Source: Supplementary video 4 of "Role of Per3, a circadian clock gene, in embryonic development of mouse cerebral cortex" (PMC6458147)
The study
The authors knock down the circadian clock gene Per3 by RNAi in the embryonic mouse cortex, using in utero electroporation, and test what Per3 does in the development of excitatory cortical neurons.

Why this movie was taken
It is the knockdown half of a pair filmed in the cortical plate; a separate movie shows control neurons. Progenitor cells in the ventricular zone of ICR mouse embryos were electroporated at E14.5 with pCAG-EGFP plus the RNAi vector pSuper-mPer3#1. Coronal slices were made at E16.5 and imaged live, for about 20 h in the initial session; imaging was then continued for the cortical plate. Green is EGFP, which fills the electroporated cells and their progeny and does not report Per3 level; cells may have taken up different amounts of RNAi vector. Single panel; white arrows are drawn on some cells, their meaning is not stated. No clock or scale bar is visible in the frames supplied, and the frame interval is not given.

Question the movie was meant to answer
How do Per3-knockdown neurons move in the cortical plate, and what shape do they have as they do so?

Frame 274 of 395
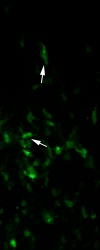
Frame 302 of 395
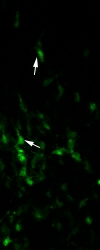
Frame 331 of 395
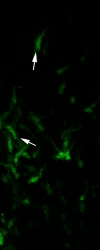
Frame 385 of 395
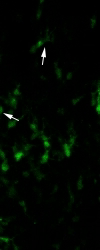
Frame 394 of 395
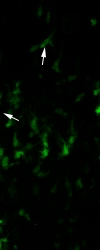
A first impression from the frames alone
A neuron climbing against the local slant turns and lines up directly behind another neuron. Seen: at frames 331-360 a compact neuron extends a tapered process toward the cluster, leaning opposite to the slant shared by most cells early in the movie. Its soma moves several steps along this path. By frame 360 the process reaches the place where a spindle neuron is pulling away from the cluster. At frames 371-382 the follower becomes wedge-shaped and turns toward the pia. At 385-394 it stands end to end behind the other neuron. Established: locomoting neurons usually follow radial glial fibres one by one. Inference: the follower may have used the leader's trailing process as a guide, or met and switched to the fibre the leader was on. Either would mean redirection still works in this slice, and that some off-axis movement is a detour between tracks, not failed steering. Overlap in depth could imitate the contact.

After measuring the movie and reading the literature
Oblique neuron turns and lines up behind neighbour
In a slice of embryonic mouse cortex, one Per3-knockdown neuron crawled obliquely towards a small group of neurons, appeared to branch, turned towards the brain surface and came to lie in file behind a stalled neuron; contact is not proven, and a control neuron partly does the same, so nothing points to a Per3 effect.

One event, in one knockdown slice, is confirmed as movement; contact and cause are not. There is no depth stack or glial label, and the one contact test I could run did not favour contact: as much signal joins 18-30% of other neuron pairs at the same spacing.

What is seen: a compact neuron deep to a small lateral cluster extends a tapered process up and right, advances along it, swings towards the pia and ends directly beneath a spindle-shaped neuron. The 395 frames hold 80 distinct images, and movie 4 is a crop of movie 2, index for index, stamped every 15 minutes; the episode lasts about 3.25 h.

Two details change the story. The 'leader' stops: it moves from y 154 to 142 and stays there while the gap closes from 37 to 7 pixels. The follower catches up with a parked cell. And the leftward slant belongs to the early movie; at this stage the field has no strong common lean.

By eye, the follower's process meets the place where the leader's tail joins another cluster cell, and for several images it seems to have two branches, one lateral and one upward along the tail. The lateral one fades and the soma follows the other. Choosing between leading-process branches is a known way for such neurons to reorient, and I favour it at about 55% for this cell.

The turn falls on a probably refocused image. There the follower loses more light than the leader (0.18 against 0.44 of normal), hinting at different depths, but 3 of 10 nearby pairs differ as much, so this decides nothing. Overlap without contact stays at about 30%. A shared unlabelled glial fibre would also explain the picture.

In control movie 1 one neuron sends a branch to a neighbour's leading process and loses its own branch, but its lateral gap narrows only from 21 to 17 pixels before the movie ends: a partial analogue. Movie 3 showed none by eye but is too dense to count as absence. So 0 of 2 independent movies repeat the full event, no rate can be compared, and nothing can be said about Per3.

The source paper plots winding tracks and lower speed but no such pair in what I viewed. Track switching, sideways movement and adhesion-driven lateral spread are established. The reader's 'redirection still works' is supported for this one cell's final few steps; following another neuron remains open. Useful by-product: videos 2 and 4 are one recording, not two samples.

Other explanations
(a) Overlap at different depths, no contact, about 30%. For: at u75 the follower falls to 0.18 and the leader to 0.44 of neighbouring-time brightness in movie 4 (0.45 vs 0.94 in movie 2, partly saturated); bridge not exceptional. Against: such a difference occurs in 0.30 of other nearby pairs in that image (10 pairs, 14 cells), so it is weak; the right-hand partner is intermediate (0.27); soma depth does not exclude process contact.
(b) Adhesion to the clump, not following, about 10%. For: horizontal bridge to the right-hand cell; somas end 7 px apart beside a stationary leader. Against: the lateral branch is lost and the cell turns to the pia.
(c) Slice deformation, about 5%. Against: shifts of 1 px or less; neighbours do not rotate with it.
(d) Per3-specific defect or rescue: untestable from one event.

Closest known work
Nearest: PMC4231986 (opened, passages): multipolar neurons move sideways, stabilise one pia-directed process, then resume radial migration; Cdk5-deficient cells have branched leading processes in CP. Same: branch choice and reorientation. Left as new: only that this one cell ends in file behind another labelled neuron.
PMC7822038 (opened, passages): migrating neurons in ferret switch from one radial glial process to another more often than in mice. Same: change of track; differs: glial process, no neuron pair.
PMC7527468 (opened, passages): FLRT/ephrin adhesion controls tangential dispersion and clustering. Same: neuron-neuron adhesion affects lateral placement; differs: populations, no single turn.
PMC1950908 (opened, passages): interneurons turn after touching labelled radial glia. Same: contact then turn; differs: interneurons, glia.
PMC5857600 (opened): nothing relevant found.

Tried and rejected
Measurements against or neutral: bridge null, 18-30% of other pairs as well bridged; depth probe, 0.30 of nearby pairs differ as much (n 10), so neither contact nor separation is established. Control pair: lateral gap shrinks only from 21 to 17 px over idx 68-77, so my first wording that it moved over to the neighbour was too strong. 
Trackers that failed: unguided peak tracker jumped from leader to right-hand cell (replaced by hand-seeded fits); control neighbour track lost after idx 65 (re-seeded). 
Pair-bearing test for alignment: control movie 1 273/826 (0.331), knockdown movie 2 77/198 (0.389), control movie 3 33/98 (0.337), isotropic 0.333; movie 4 25/58 is not independent; same cells reused, measure not validated, no conclusion. 
Movie 3 matched neither movie 1 nor 2. No micrometre scale recovered.

